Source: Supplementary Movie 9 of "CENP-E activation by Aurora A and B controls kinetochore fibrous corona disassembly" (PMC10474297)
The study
The authors use mutants, RNAi, inhibitors and live imaging in human cells to study CENP-E, a plus-end-directed microtubule motor at kinetochores, and its phosphorylation by Aurora kinases at T422.

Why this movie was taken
To compare CENP-E inhibition with and without Spindly, the adaptor that recruits dynein to kinetochores. U2OS cells express inducible GFP-CENP-E, wild type (WT) or T422A (cannot be phosphorylated at T422). Five rows, labelled: WT; WT + GSK923295; WT + GSK923295 + siSPDLY (Spindly RNAi); T422A + GSK923295 + siSPDLY; T422A + CmpdA + siSPDLY. GSK923295 locks CENP-E on microtubules in a rigor-like state; Cmpd-A is ATP-competitive and does not increase microtubule binding. Left: GFP-CENP-E (grey). Right: merge, GFP-CENP-E green, DNA (H2B-RFP) blue, tubulin (SiR-tubulin) red. Spinning-disk maximum projections; clock hour:min, 00:00 to 01:30, 46 frames (about 2 min apart if evenly spaced). No scale given; what time zero marks is not stated.

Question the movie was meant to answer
Where is CENP-E over time in each condition, and how do the chromosomes and spindle behave?

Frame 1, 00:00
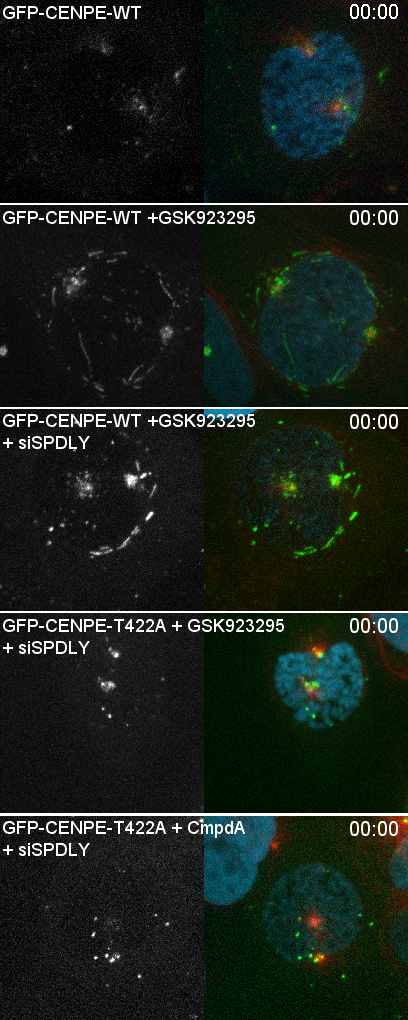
CENP-E is a large kinesin that walks toward microtubule plus ends. In mitosis it joins the fibrous corona, the outer kinetochore layer that expands before microtubules attach, and carries chromosomes away from the poles toward the spindle equator. Dynein, recruited by Spindly, pulls the other way, carrying chromosomes poleward and stripping corona proteins off attached kinetochores. Inhibiting CENP-E with and without Spindly therefore asks which of the motor's later positions depend on dynein, and whether rigor binding or loss of T422 phosphorylation changes them.

All five cells still appear to be in late G2 or prophase: the H2B signal fills a compact nucleus, coarsely condensed in the untreated WT and T422A + GSK923295 cells, and tubulin, where visible, concentrates at centrosomes rather than in a spindle. CENP-E is not yet on kinetochores; it is probably still kept out by the nuclear envelope, since signal over the nucleus can come from above or below it in these projections. In both WT + GSK923295 cells, the motor forms rods curving around the nucleus plus clusters near the centrosomes, as expected if rigor motors coat stretches of microtubule. Untreated WT shows only faint pericentrosomal signal, and both T422A cells show puncta, many near centrosomes, without long rods. Expression and cell-cycle stage may contribute to these differences.

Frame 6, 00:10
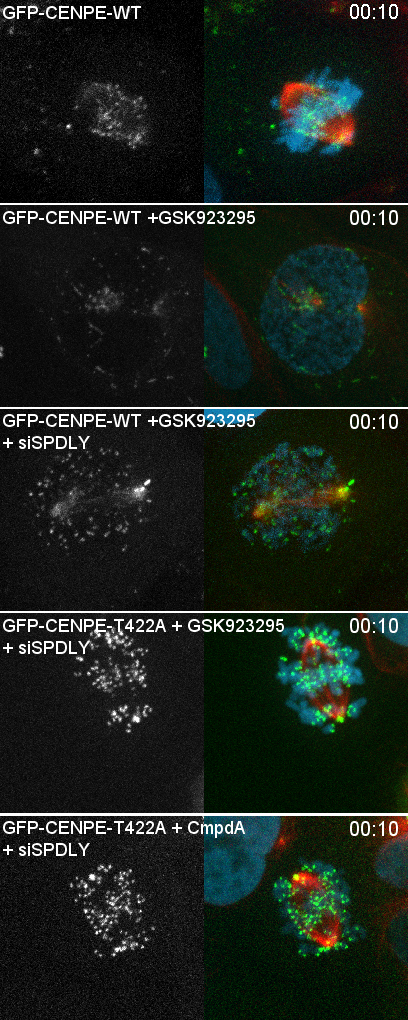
Nuclear envelope breakdown, inferred from CENP-E reaching the chromosomes, releases the motor onto kinetochores within about one frame. Puncta appear across the chromosomes by 00:02 in T422A + GSK923295, 00:04 in untreated WT and T422A + CmpdA, and 00:10 in WT + GSK923295 + siSPDLY. This supports nuclear exclusion beforehand, and shows that neither the inhibitors, T422A nor Spindly RNAi prevents initial loading.

WT + GSK923295 alone is still in prophase. In both WT + GSK923295 cells most perinuclear rods shorten and fade before any kinetochore signal, probably as interphase microtubules disassemble, though one short rod remains beside a centrosome at 00:10 in the Spindly RNAi cell. In that cell a microtubule bundle joins the two asters by 00:08 and rigor motors fan along it from both centrosomes, so they bind spindle microtubules from the start. The T422A cells started closer to breakdown, so their lack of rods may partly reflect stage.

Untreated WT has already built a bipolar spindle, with most chromosomes gathering between its poles. The T422A spindles are bipolar too, but CENP-E-bright kinetochores remain around the poles, and with GSK923295 they separate into polar and equatorial groups, consistent with failed plus-end transport of polar chromosomes.

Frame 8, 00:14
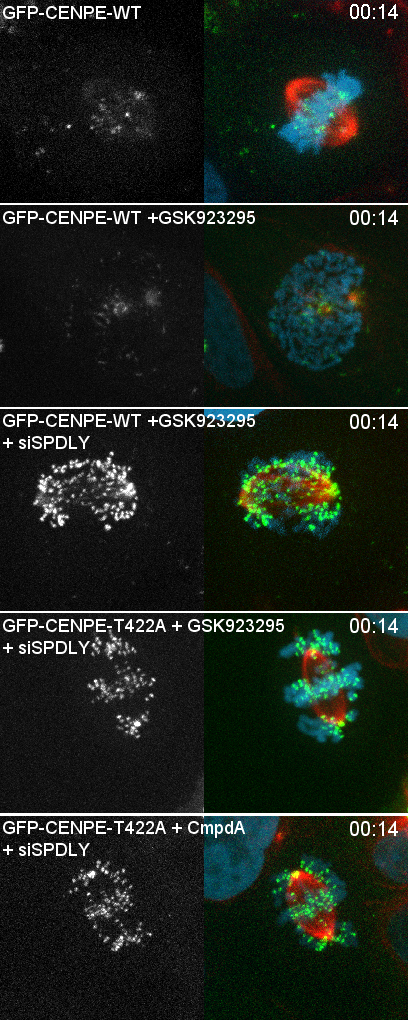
Kinetochores are now handling CENP-E differently depending on whether Spindly is present. In untreated WT, chromosomes compact into a plate while CENP-E falls to a few puncta plus faint spindle signal, as expected if end-on attachment lets dynein strip the corona. In both T422A cells, equatorial kinetochores keep bright CENP-E as they align. That fits lost Spindly-dependent stripping, though drug, mutation and expression also differ. Their polar groups persist, most sharply with GSK923295, so many chromosomes congress without CENP-E motility while those already near poles stay stranded.

In WT + GSK923295 + siSPDLY, kinetochore CENP-E brightens steeply by 00:12, probably through continued recruitment into an expanding corona. As the spindle thickens, chromosomes draw in around it and many kinetochores crowd toward both poles by 00:14. Poleward movement despite Spindly RNAi could reflect residual dynein or microtubule flux carrying rigor-bound motors.

WT + GSK923295 remains in prophase: chromatin condenses into threads, but no kinetochore CENP-E is evident.

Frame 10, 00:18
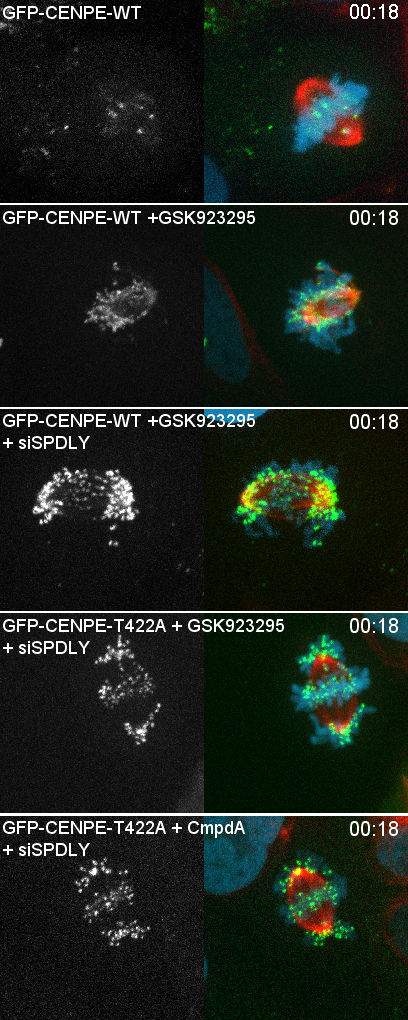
WT + GSK923295 now enters prometaphase, giving the Spindly-positive comparison. Nuclear envelope breakdown, inferred from CENP-E reaching chromosomes by 00:16, is followed within about one frame by chromosomes collapsing around a small bipolar spindle. By 00:18 CENP-E marks some kinetochores but also lines the spindle almost continuously toward its poles. Rigor motors probably bind spindle microtubules directly, and Spindly-dynein may already be pulling motors off kinetochores onto them; the frames cannot separate these routes.

Without Spindly, the matching WT cell was already brighter and more punctate at a similar stage. Its kinetochores now pack into two polar crescents with chromosome arms trailing outward, leaving dimmer puncta between. Rigor-bound CENP-E may tether kinetochores near the poles, but in a companion movie WT kinetochores also crowd poleward with Cmpd-A and Spindly RNAi, so the crowding need not depend on rigor binding.

T422A + CmpdA also holds two polar groups and an equatorial plate; T422A with Spindly RNAi alone does the same in another companion movie, so the split requires neither rigor nor any inhibitor. In untreated WT, one chromosome with bright CENP-E sits apart from the plate in one half-spindle at 00:18, a late arrival still carrying its motor.

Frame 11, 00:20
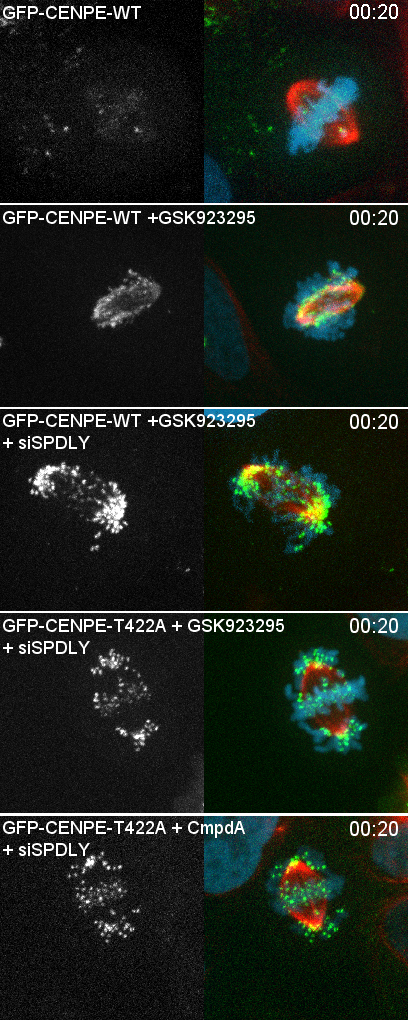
With Spindly present, rigor-locked CENP-E is shifting from kinetochores onto the spindle. In WT + GSK923295, many of the discrete puncta seen at 00:18 are lost, and the motor now outlines the elongating spindle almost continuously from pole to pole while chromosomes still surround it. The loss at kinetochores fits dynein stripping motors onto microtubules, where rigor binding would hold them. Direct binding probably adds to it, because in a companion movie GSK923295 brings CENP-E strongly onto spindles whose chromosomes are already aligned.

Without Spindly, the matching WT cell keeps CENP-E in bright kinetochore puncta, which pack more tightly around both poles as the whole spindle turns. Its chromosome arms still trail outward and a few dimmer kinetochores remain between the poles, so retention at kinetochores and poleward crowding continue together.

In T422A + GSK923295, equatorial puncta are only about 55-60% as bright as polar ones, as they have been since 00:16, so aligned kinetochores are already shedding CENP-E. T422A + CmpdA keeps its three groups, with equatorial puncta starting to dim. Untreated WT loses most plate puncta, consistent with progressing attachment; its brightest remaining punctum is on the detached chromosome, still waiting in one half-spindle.

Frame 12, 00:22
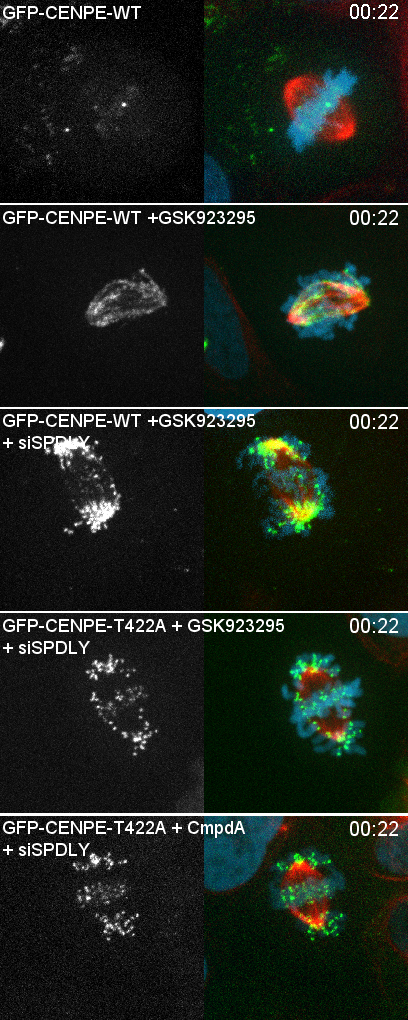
Rigor-locked CENP-E is now distributed mainly along spindle fibres when Spindly is present. In WT + GSK923295, the motor resolves into continuous strands running between the poles, with few distinct kinetochore puncta left, although chromosomes still surround the spindle rather than forming a plate. The motor has therefore largely left kinetochores before alignment, which fits dynein stripping followed by rigor capture on microtubules better than loss upon biorientation.

Without Spindly, the matching WT cell tightens its two polar clusters further as its spindle keeps turning. Only dimmer puncta remain between them, alongside some central chromatin, so a minority of chromosomes probably escape the polar trap and hold less CENP-E.

Equatorial kinetochores are now about half as bright as polar ones in both T422A cells, strengthening the case for partial, Spindly-independent corona loss on alignment, or for incomplete knockdown. T422A + CmpdA separates its plate more cleanly from both polar groups.

In untreated WT, the last detached chromosome appears to reach the plate. It is no longer separate from it, a strand of chromatin trails into the half-spindle it occupied, and one bright CENP-E punctum now lies within the plate, probably its kinetochore. Active CENP-E may have carried it there, as its plus-end motility predicts.

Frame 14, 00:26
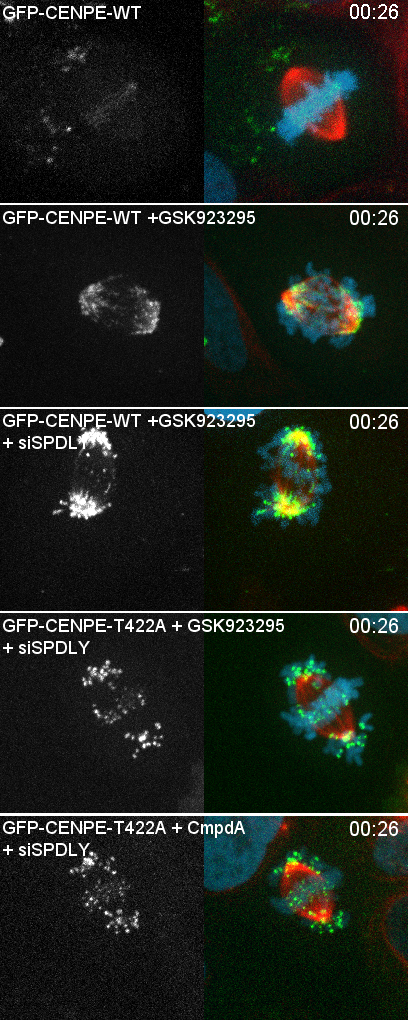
Rigor-locked CENP-E is now moving poleward along the spindle when Spindly is present. In WT + GSK923295, the pole-to-pole strands thin across the middle by 00:24, and by 00:26 the mid-spindle signal is less than half its 00:22 level while the pole-proximal regions have gained, although tubulin still spans the broadened spindle. In other cells, removing dynein heavy chain prevents most of this polar accumulation after GSK923295, with flux suggested for the remainder (PMC7617963), so both may act here; chromosomes still surround the spindle without a plate.

Without Spindly, the matching WT cell keeps its CENP-E in compact polar kinetochore clusters, with faint puncta and short streaks between them.

The plate tightens in T422A + GSK923295 as fewer equatorial kinetochores stay bright, and those in T422A + CmpdA are also well below the polar ones. Polar kinetochores in the same cells hold their brightness, so bleaching alone is unlikely; attachment-linked loss without full Spindly function gains support.

Untreated WT loses its last bright punctum by 00:24, within about a frame of the late chromosome reaching the plate, leaving a faint band along it, probably residual kinetochore CENP-E in metaphase.

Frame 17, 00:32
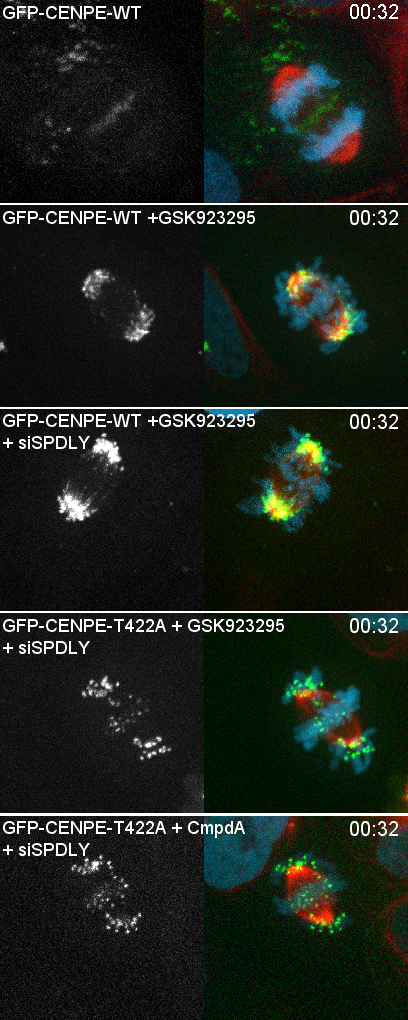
Untreated WT satisfies its checkpoint and enters anaphase, about 26 minutes after its inferred nuclear envelope breakdown. The plate is intact at 00:28, broadens as sisters start to part at 00:30, and is two separated chromosome masses by 00:32. CENP-E briefly becomes a faint scatter, then forms a band between the masses: it has moved to the spindle midzone, where antiparallel microtubule plus ends overlap. Falling Cdk1 activity probably permits this switch.

Neither T422A cell has divided, although their chromosomes first showed CENP-E at about the same time or earlier. Their plates coexist with CENP-E-bright polar kinetochores, which probably keep the checkpoint on.

In WT + GSK923295, the spindle middle empties further of CENP-E, leaving two compact polar caps as the spindle turns; some chromatin lies centrally, but there is no clean plate. Without Spindly, the WT polar clusters remain far brighter, and faint streaks reach inward from them, so some rigor motors probably also sit on microtubules there.

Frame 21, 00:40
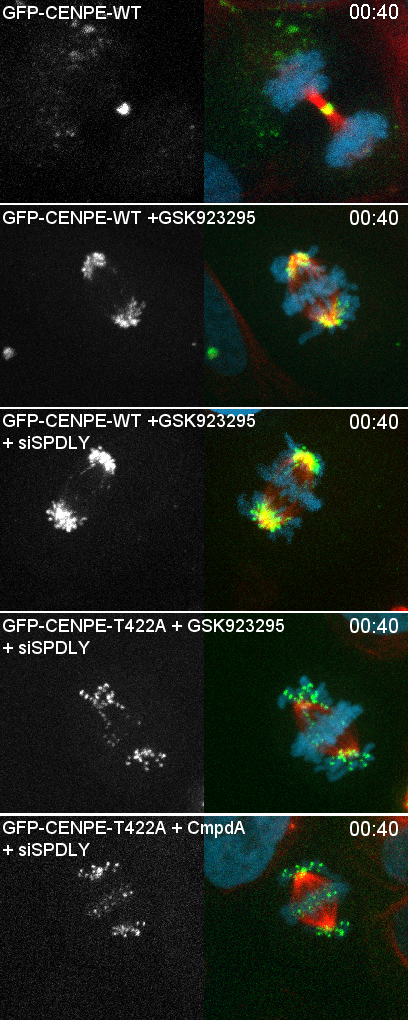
Untreated WT completes chromosome separation and furrows, carrying CENP-E into the centre of the intercellular bridge. The motor's midzone band sharpens through 00:36. By 00:38 the midzone microtubules are squeezed into a narrow bundle, and CENP-E is compacted into one bright focus within it. Because the band and microtubules narrow together, furrow ingression probably concentrates motors already held at antiparallel overlaps, where CENP-E is known to bind the crosslinker PRC1 (PMC10620760), though further recruitment could add to the brightness.

No inhibited cell enters anaphase, consistent with checkpoint signalling from polar chromosomes. In WT + GSK923295, CENP-E at the poles resolves into short strands fanning inward, supporting microtubule-bound rigor motors rather than kinetochores alone. Without Spindly, the matching WT poles remain rosettes of bright puncta with fainter streaks, and more chromatin gathers centrally.

In T422A + GSK923295, equatorial puncta fade further, and a short line of fainter puncta runs from one polar group toward the plate from 00:34. These could be late kinetochores or CENP-E travelling on fibres. In T422A + CmpdA equatorial puncta align into a narrow band but remain clearly detectable, so alignment does not fully remove CENP-E here. Polar kinetochores persist in both.

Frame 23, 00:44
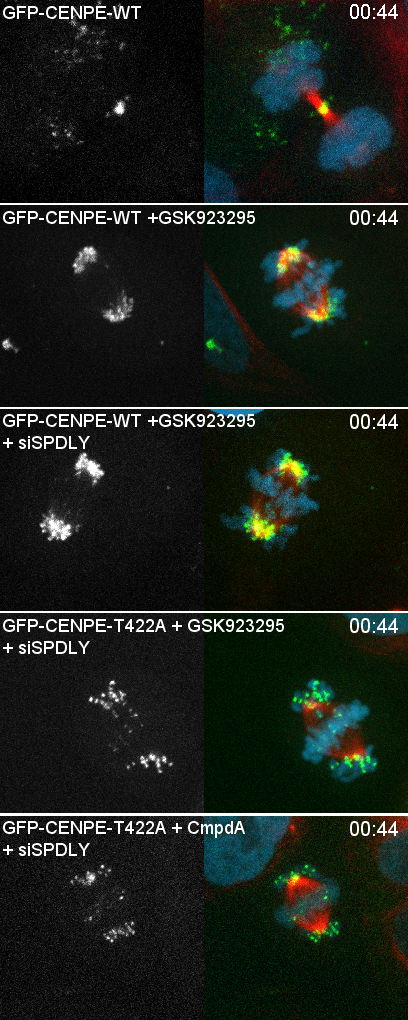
Untreated WT moves from telophase toward nuclear reformation: its daughter chromatin masses swell and smooth from ragged clusters into rounder bodies, probably as chromosomes decondense and nuclear envelopes re-form. CENP-E stays focused at the middle of the intercellular bridge, with no visible return to chromatin, so this pool is probably held by bundled midbody microtubules.

The clearest change among the inhibited cells is in T422A + CmpdA. Its aligned kinetochores lose much of their CENP-E, leaving only a few distinct puncta across the plate, while polar kinetochores stay bright. The band seen at 00:40 was therefore slower loss rather than stable retention, matching the sparse equatorial signal in T422A + GSK923295. Attachment-linked loss can evidently proceed after Spindly RNAi, whether through residual Spindly-dynein or another route.

Both WT + GSK923295 cells keep their polar CENP-E and disordered central chromatin. None of the four inhibited cells enters anaphase, consistent with a checkpoint kept active by polar chromosomes.

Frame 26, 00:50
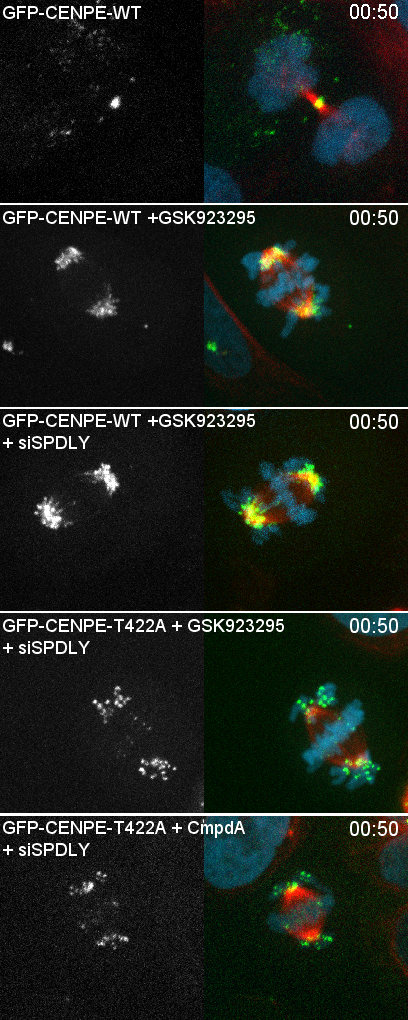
The arrested cells are now separating chromosomes that can congress without CENP-E motility from those that cannot. In T422A + GSK923295, the central chromosomes compact into a straight, well-defined plate with only a few faint CENP-E puncta, while the polar chromosomes stay behind the spindle poles with bright kinetochores. In T422A + CmpdA, only two or three plate puncta remain by 00:50 as polar ones persist, extending the attachment-linked loss. Its poles now lie about a quarter closer together than at 00:16 and its chromatin band is thickening, so the spindle is shortening, tilting or both. No polar kinetochore visibly crosses to the plate in either cell, so the trap is stable over these minutes and probably sustains the checkpoint.

With WT motor and GSK923295, central chromatin remains ragged when Spindly is present, but begins to draw into a rough band by 00:50 without it. There the spindle keeps turning with both bright polar clusters and their inward streaks intact, so the clusters move with the poles. With Spindly, the polar caps are about 15% dimmer than at 00:40 while CENP-E in a neighbouring interphase cell is not, so motor loss is more likely than bleaching alone.

In untreated WT, daughter nuclei continue to round while CENP-E stays in the bridge.

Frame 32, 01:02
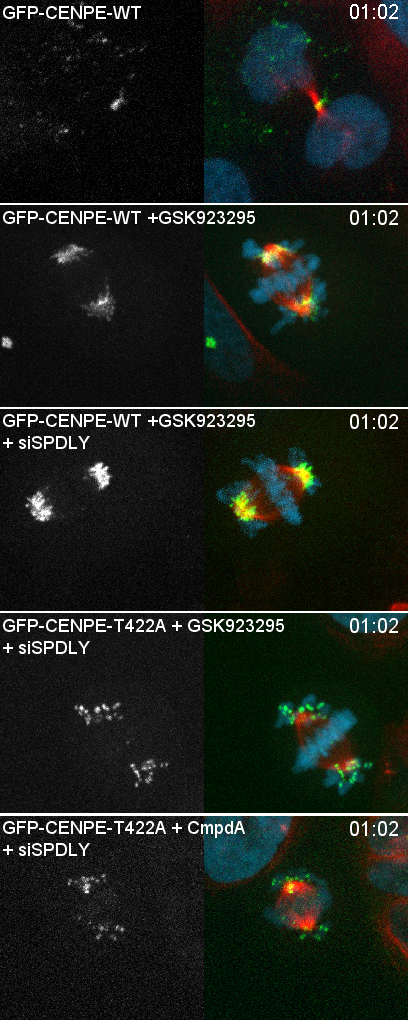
WT cells treated with GSK923295 still align chromosomes that escape the poles, but later than either T422A cell. In WT + GSK923295 + siSPDLY, the central chromatin compacts into a recognisable plate by about 00:56 and keeps it through 01:02, with almost no CENP-E on it. Rigor-bound motor may cause the delay, though expression also differs. The inward CENP-E streaks shorten and fade, leaving compact, bright polar clusters. Motors on those fibres may be carried poleward by flux or may detach; the frames cannot tell which. With Spindly present, central chromatin also draws into a band from about 00:56 but stays more irregular, while the polar caps dim and look fibrous, fitting a microtubule-bound pool that is slowly lost.

Both T422A cells have almost cleared CENP-E from their aligned chromosomes, yet their polar kinetochores remain punctate and stranded. With GSK923295 the plate stays sharp. With CmpdA it broadens into a wide mass from about 00:54 as the poles continue to approach, about a third closer than at 00:16. Spindle tilt, shortening or both would do this. Neither cell has entered anaphase about an hour after envelope breakdown, as expected if these few unattached chromosomes sustain the checkpoint.

In untreated WT, the nuclei become smoother, and the midbody CENP-E focus weakens and elongates, perhaps as the bridge is remodelled.

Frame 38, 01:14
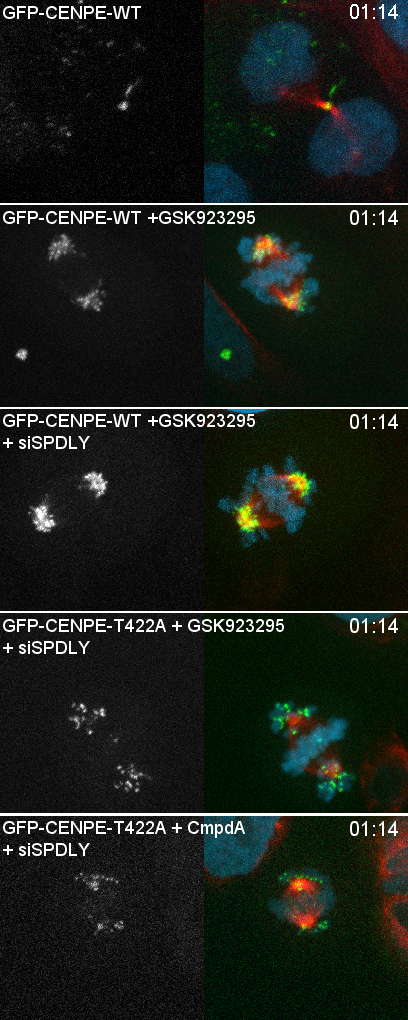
Chromosomes that congressed without CENP-E motility are not held equally well during the arrest. In WT + GSK923295 + siSPDLY, the plate is distinct until about 01:06, then broadens from 01:08 to 01:14 into an irregular central mass. The polar CENP-E clusters stay bright and the poles draw only about 7% closer, but even a modest spindle tilt could widen the projected plate. Unstable attachments under rigor-motor tethering could loosen it too. Cohesion fatigue is less likely this soon: in HeLa cells arrested with a CENP-E inhibitor, scattering came on average 164 minutes after envelope breakdown (PMC3149067), against about an hour here. No poleward separation suggests anaphase.

With Spindly, the central band holds until about 01:12 and then starts to loosen. The polar caps become more granular, so some of that motor may be on polar kinetochores as well as on microtubules. The T422A + GSK923295 plate persists, whereas T422A + CmpdA now shows one broad chromatin mass over a foreshortened spindle. Both T422A cells keep polar kinetochores punctate and stranded, without anaphase.

In untreated WT, bridge microtubules thin while CENP-E remains at the midbody. The apparent elongation at 01:02 now resolves into a compact focus plus an off-axis, tubulin-poor rod of unclear identity. Abscission is not evident.

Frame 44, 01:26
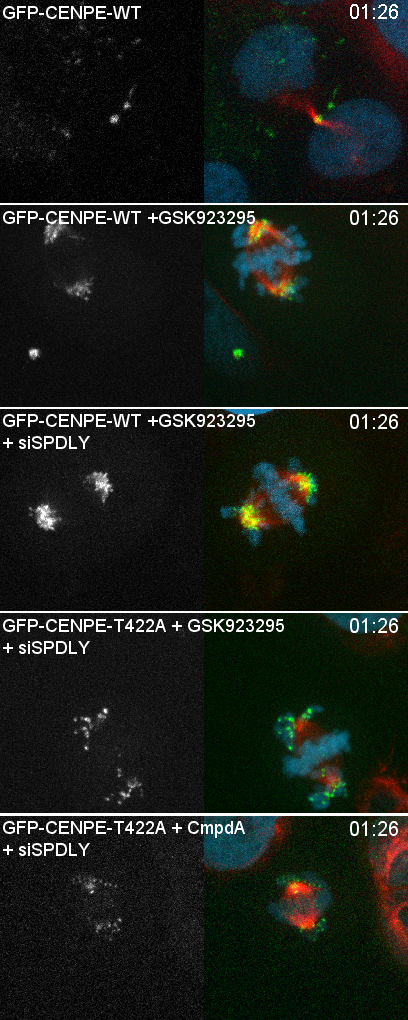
Chromosomes that congressed without CENP-E motility can regain order during the arrest. In WT + GSK923295 + siSPDLY, the irregular central mass resolves again into a plate across the spindle from about 01:18 and is clear at 01:24–01:26, while its polar clusters stay bright. This recovery further argues against cohesion fatigue, since separated sisters would be unlikely to realign; transient unstable attachment or spindle tilt fits better.

With Spindly present, the earlier central band breaks up by 01:16–01:22 and returns only roughly by 01:26, with many chromosomes still around the poles. Its dimmer CENP-E again includes a strand running inward from one pole, so microtubule-bound motor persists beside the granular signal.

In both T422A cells, polar kinetochores shift locally but stay stranded, and the T422A + GSK923295 plate becomes somewhat less straight as chromatin from one polar group reaches close to it. T422A + CmpdA keeps its broad central mass between closely spaced poles. None of the four inhibited cells enters anaphase, consistent with sustained checkpoint signalling.

In untreated WT, bridge microtubules still reach the midbody CENP-E focus from both sides, so abscission remains unseen; the adjoining rod resolves into a second punctum with a faint tail.

